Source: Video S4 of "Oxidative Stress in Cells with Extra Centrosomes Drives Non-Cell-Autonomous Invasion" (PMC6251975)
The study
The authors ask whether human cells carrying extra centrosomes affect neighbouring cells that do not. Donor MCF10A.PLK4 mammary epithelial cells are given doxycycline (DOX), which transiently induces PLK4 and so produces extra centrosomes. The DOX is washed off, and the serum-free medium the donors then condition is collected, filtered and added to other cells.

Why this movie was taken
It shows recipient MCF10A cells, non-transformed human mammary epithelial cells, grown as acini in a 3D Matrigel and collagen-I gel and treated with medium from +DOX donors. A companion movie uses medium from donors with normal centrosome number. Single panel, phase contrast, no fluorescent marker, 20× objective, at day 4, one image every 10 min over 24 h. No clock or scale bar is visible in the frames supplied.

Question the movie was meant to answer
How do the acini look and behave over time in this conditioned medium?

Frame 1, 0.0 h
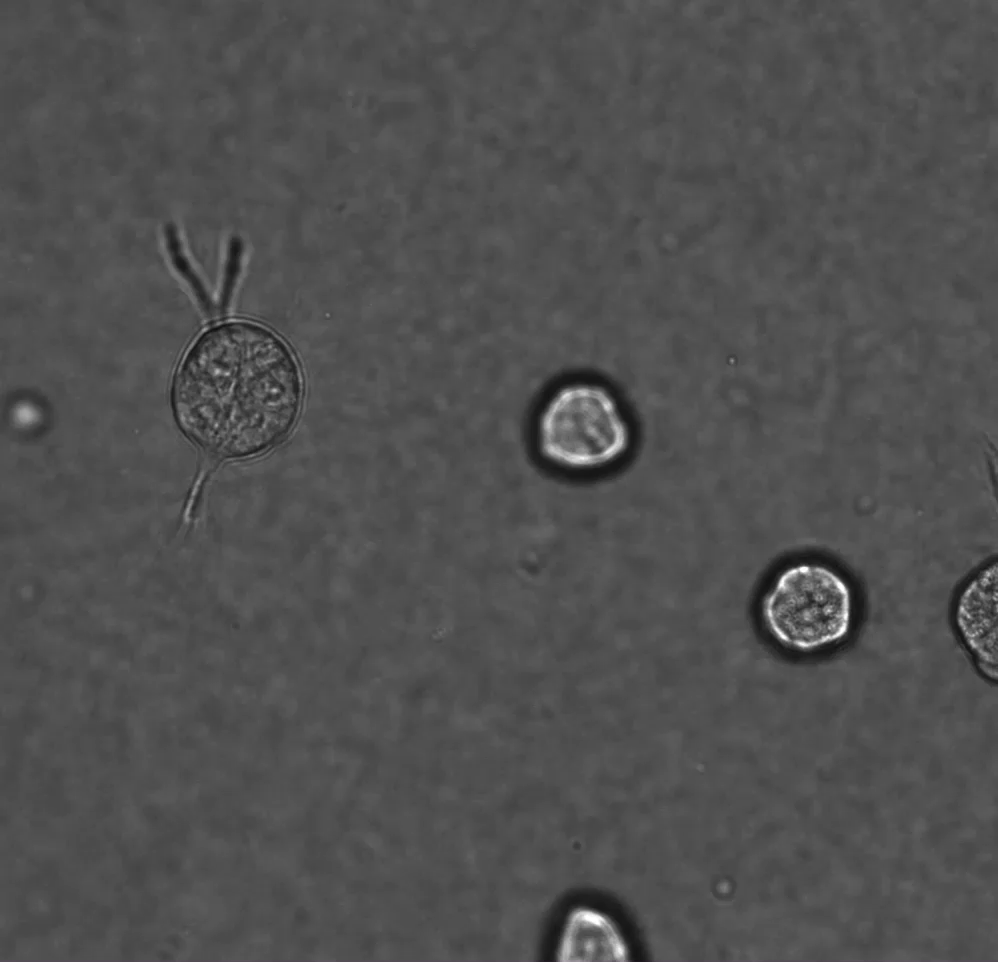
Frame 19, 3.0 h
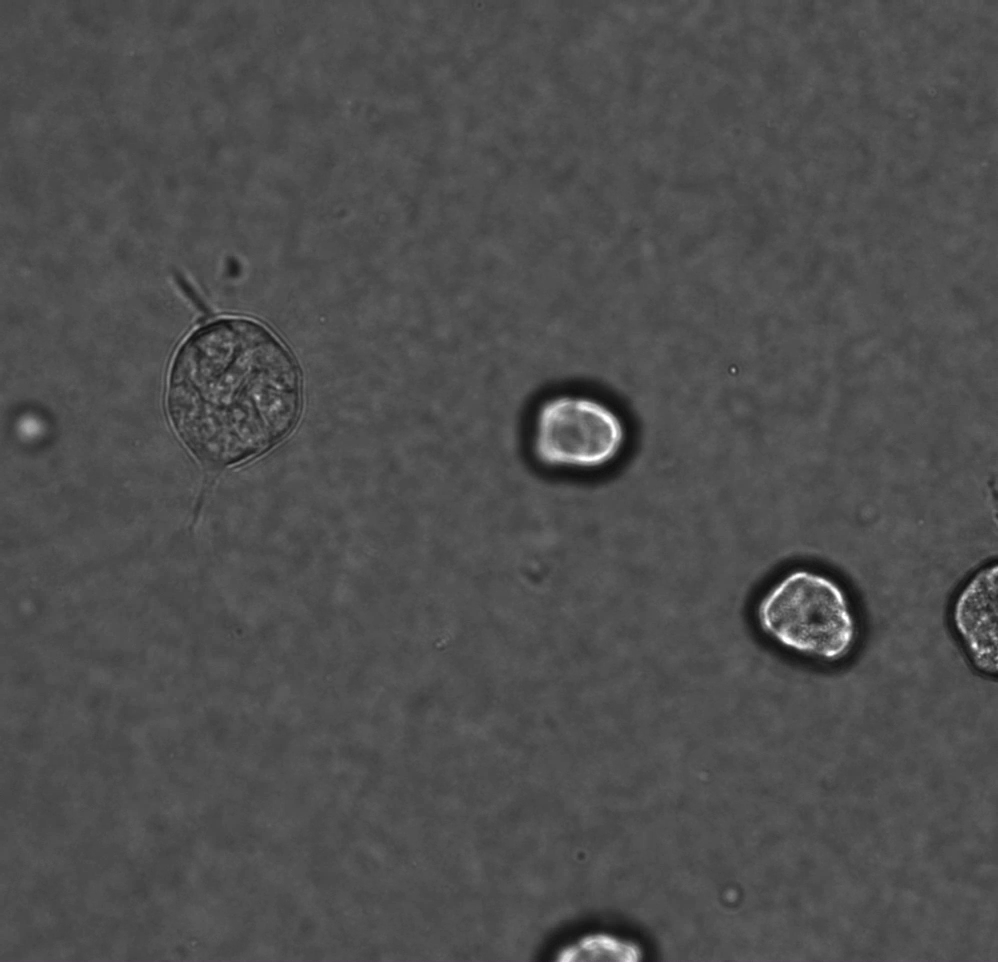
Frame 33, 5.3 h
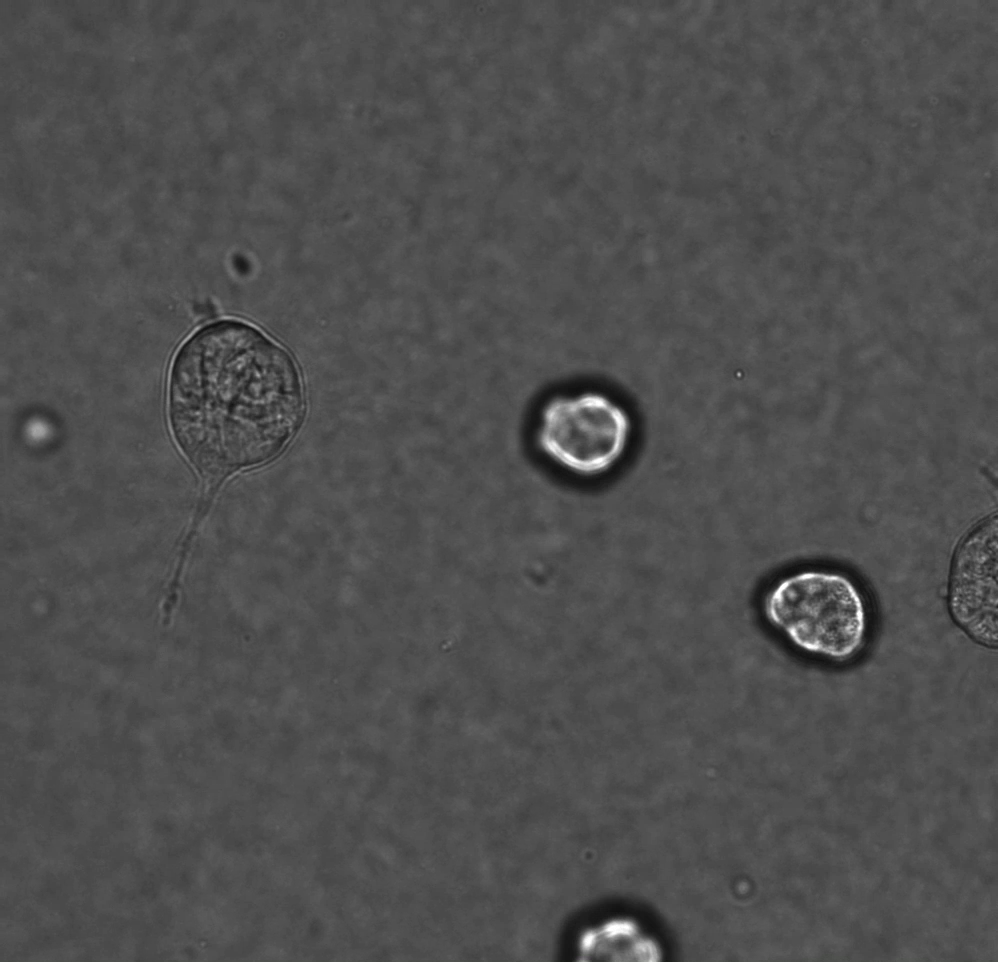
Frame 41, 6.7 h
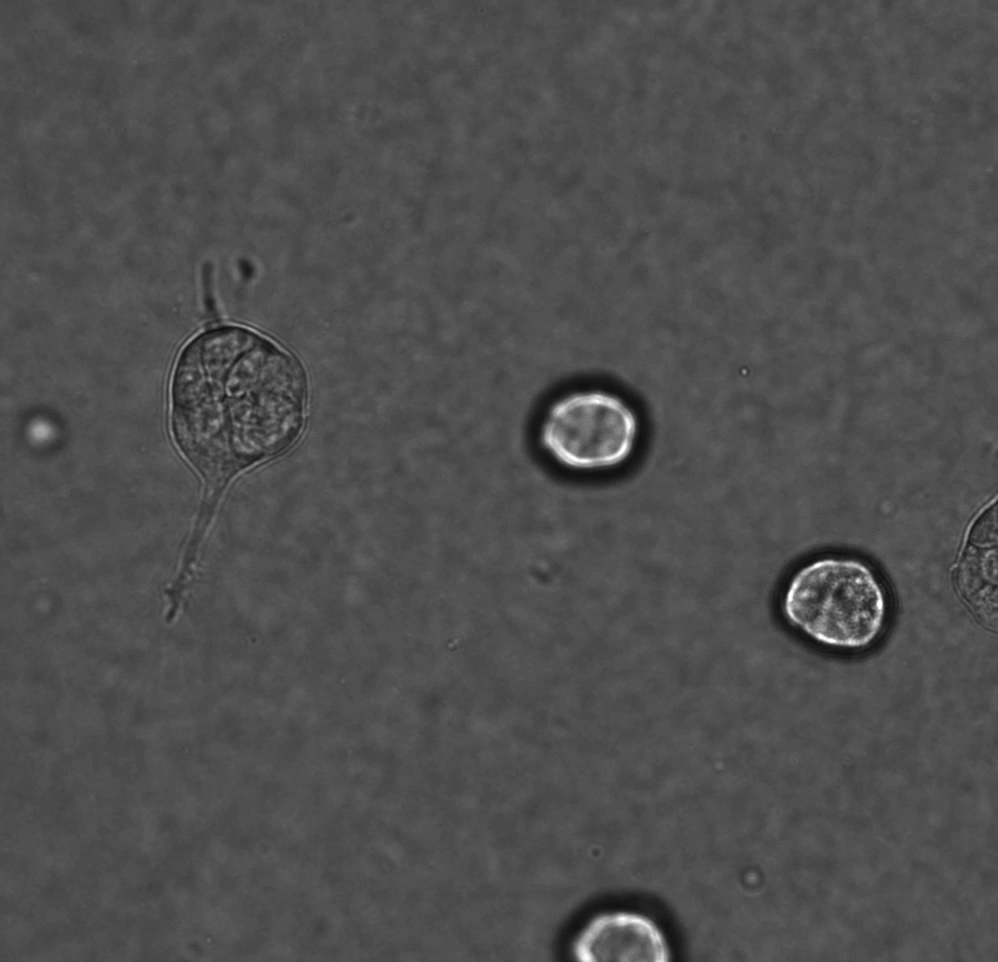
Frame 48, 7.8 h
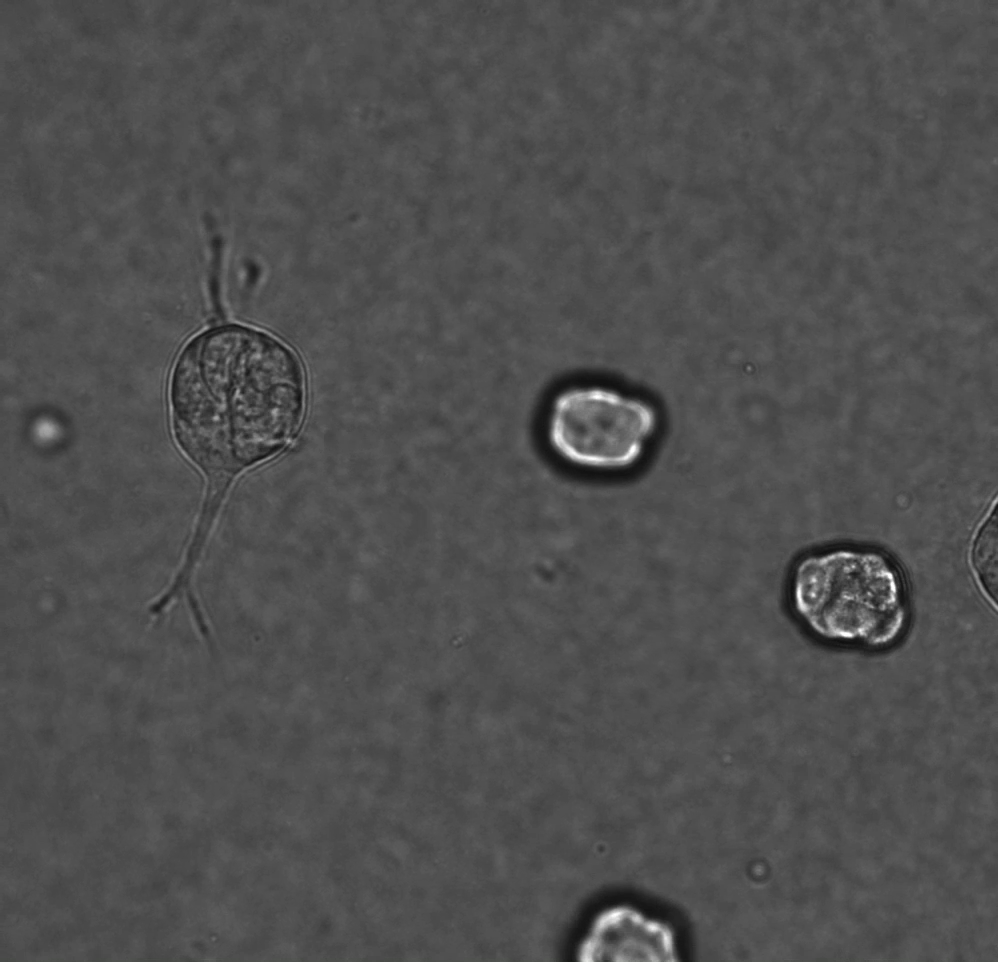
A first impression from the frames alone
The gel is first stretched toward something outside the field, then the strain reverses. The notes measure gel shrinkage from 11.3 h, but the earlier phase looks like extension. From 0 to 11.3 h specks and acini move toward the side where the side-edge acinus leaves view, and the displacement grows toward that side. The spacing between the central acinus and its neighbour increases by roughly a sixth on the contact sheets. The side-edge acinus also slides out, then returns to the border after about 13 h. By 16.7 h a speck near the neighbour is back close to its starting position. Part of the later contraction may therefore be return from an earlier stretch. A tug-of-war between acini in view and unseen ones would fit, as would release of an outside anchor. The summary's contraction figure depends on choosing 11.3 h, near the point of greatest stretch, as its start.

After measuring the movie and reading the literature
Gel pulled outward first, then pulled inward
In one movie, the gel beside the right border is dragged up and to the right for about seven hours, towards something outside the picture, and then turns back towards the acini inside it, as if two groups of cells took turns pulling on the same gel; what pulled was not tested.

The first reader suspected that the contraction in this movie starts from a gel already stretched the other way. Near the right border that is true, but the evidence is narrow: all 7 lengthened pairs, of 14 printed, share one speck.

Specks in the gel serve as markers. For about four hours most follow, within some 10 px, the drift also seen in the companion control movie. Then the whole field moves right, and the gel beside the neighbour acinus moves far more: 81 px by 11.3 h, against 32-43 px on the left and in the middle. The acinus next to that speck moves as far, so it is carried with the gel and does not just crawl. The five right-hand specks show about 15% lengthening along x and 7% narrowing across. The left half shortens slightly. The one-sixth gain in acinus spacing holds only along x; the true gain is 6%.

Where does the pull come from? Lines along the speck paths meet outside the right border between 6 and 11.3 h, and among the acini in view after 13.5 h. By 16.7 h, 2 of 9 specks have clearly moved back; 6 still move right. An outside anchor letting go would predict recoil everywhere. Neither of the two far-left specks recoils in the following hours. So I favour a change of dominant puller.

Three points hold that back. The neighbour's protrusions are first seen about an hour after the speck peaks. A new inside pull could hide recoil on the left. The side-edge acinus moves outward itself and is not shown to be the source. Elastic return probably contributes.

The baseline warning has different weight in different places. For the two acini, about 15% of the later shortening undoes the earlier stretch. For one gel pair, about 80% of the change up to 16.7 h does.

In the other +DOX movie the gel deforms strongly, and 2 of 10 specks, side by side, drift more than 20 px and turn back; none of 7 do in its control. With two movies per condition, this suggests a cellular origin but cannot tie it to the medium.

The paper does not discuss gel motion; Figure S1C prints stills of this movie for its protrusions. Back-and-forth pulling of collagen by mammary organoids is published. What is left is one plausible handover between groups of acini. A wider field with beads, in depth, and ablation of one acinus would test it.

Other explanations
1. Outside anchor weakens and the gel recoils elastically. For: the right-hand speck starts back before protrusions are seen; it returns near its start; organoid gels pull and relax over hours (PMC8115695); in f69-82 the right-hand specks stall or turn. Against: 2 of 2 far-left specks never move back, convergence moves inside, and shortening goes past the start. About 30% as the main cause; a share is likely.
2. Stage drift or rotation. Against: pair distances change by up to 15.6%; companion drift is about 8 px. Under 2%.
3. Acinus crawling through still gel. Against: the speck beside the neighbour moved as far. Under 5% for the neighbour. It does fit the side-edge acinus before f37, which shifted up while that speck barely moved.
4. Focus change or tilt. Focus does shift, but lateral motion is tens of pixels and position-dependent. About 5%.
5. Gel swelling or a medium effect. Not seen in -DOX gels. About 3%.

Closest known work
Nearest, opened: PMC8115695. Beads in collagen around human mammary organoid branches are pulled in and relax over hours, long range and partly plastic. Same: back-and-forth gel displacement by mammary epithelium. What is left as new: possible change of dominant puller between two groups, one event, in MCF10A acini.
Opened: PMC13768457, landmarks around MDA-MB-231 spheroids move inward, some only once local protrusions appear; no reversal in the passages read. PMC3972096, MCF10A cells pull collagen fibres and neighbours join; no reversal in the passages read. PMC8394122, MCF10A acini exert traction during invasion; single acini.
Abstracts only: PMC7192581, PMC10903482, PMC3316584. A 2014 paper on mechanically interacting mammary acini, recalled from memory, was searched for and not retrieved; it may be closer.

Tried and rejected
Texture correlation was dropped because one-frame steps disagreed with longer lags. A first pair-strain call failed on a missing track and was rerun. Whole-acinus template tracks were unreliable (lowest correlation 0.5-0.7); segmented centroids were used. Whole-field stretch and uniform translation were both rejected. Elastic release is disfavoured as the sole cause, not excluded. Searches on interacting acini, tug-of-war, spheroid traction and centrosome-linked contraction showed no handover in the titles and openings returned.

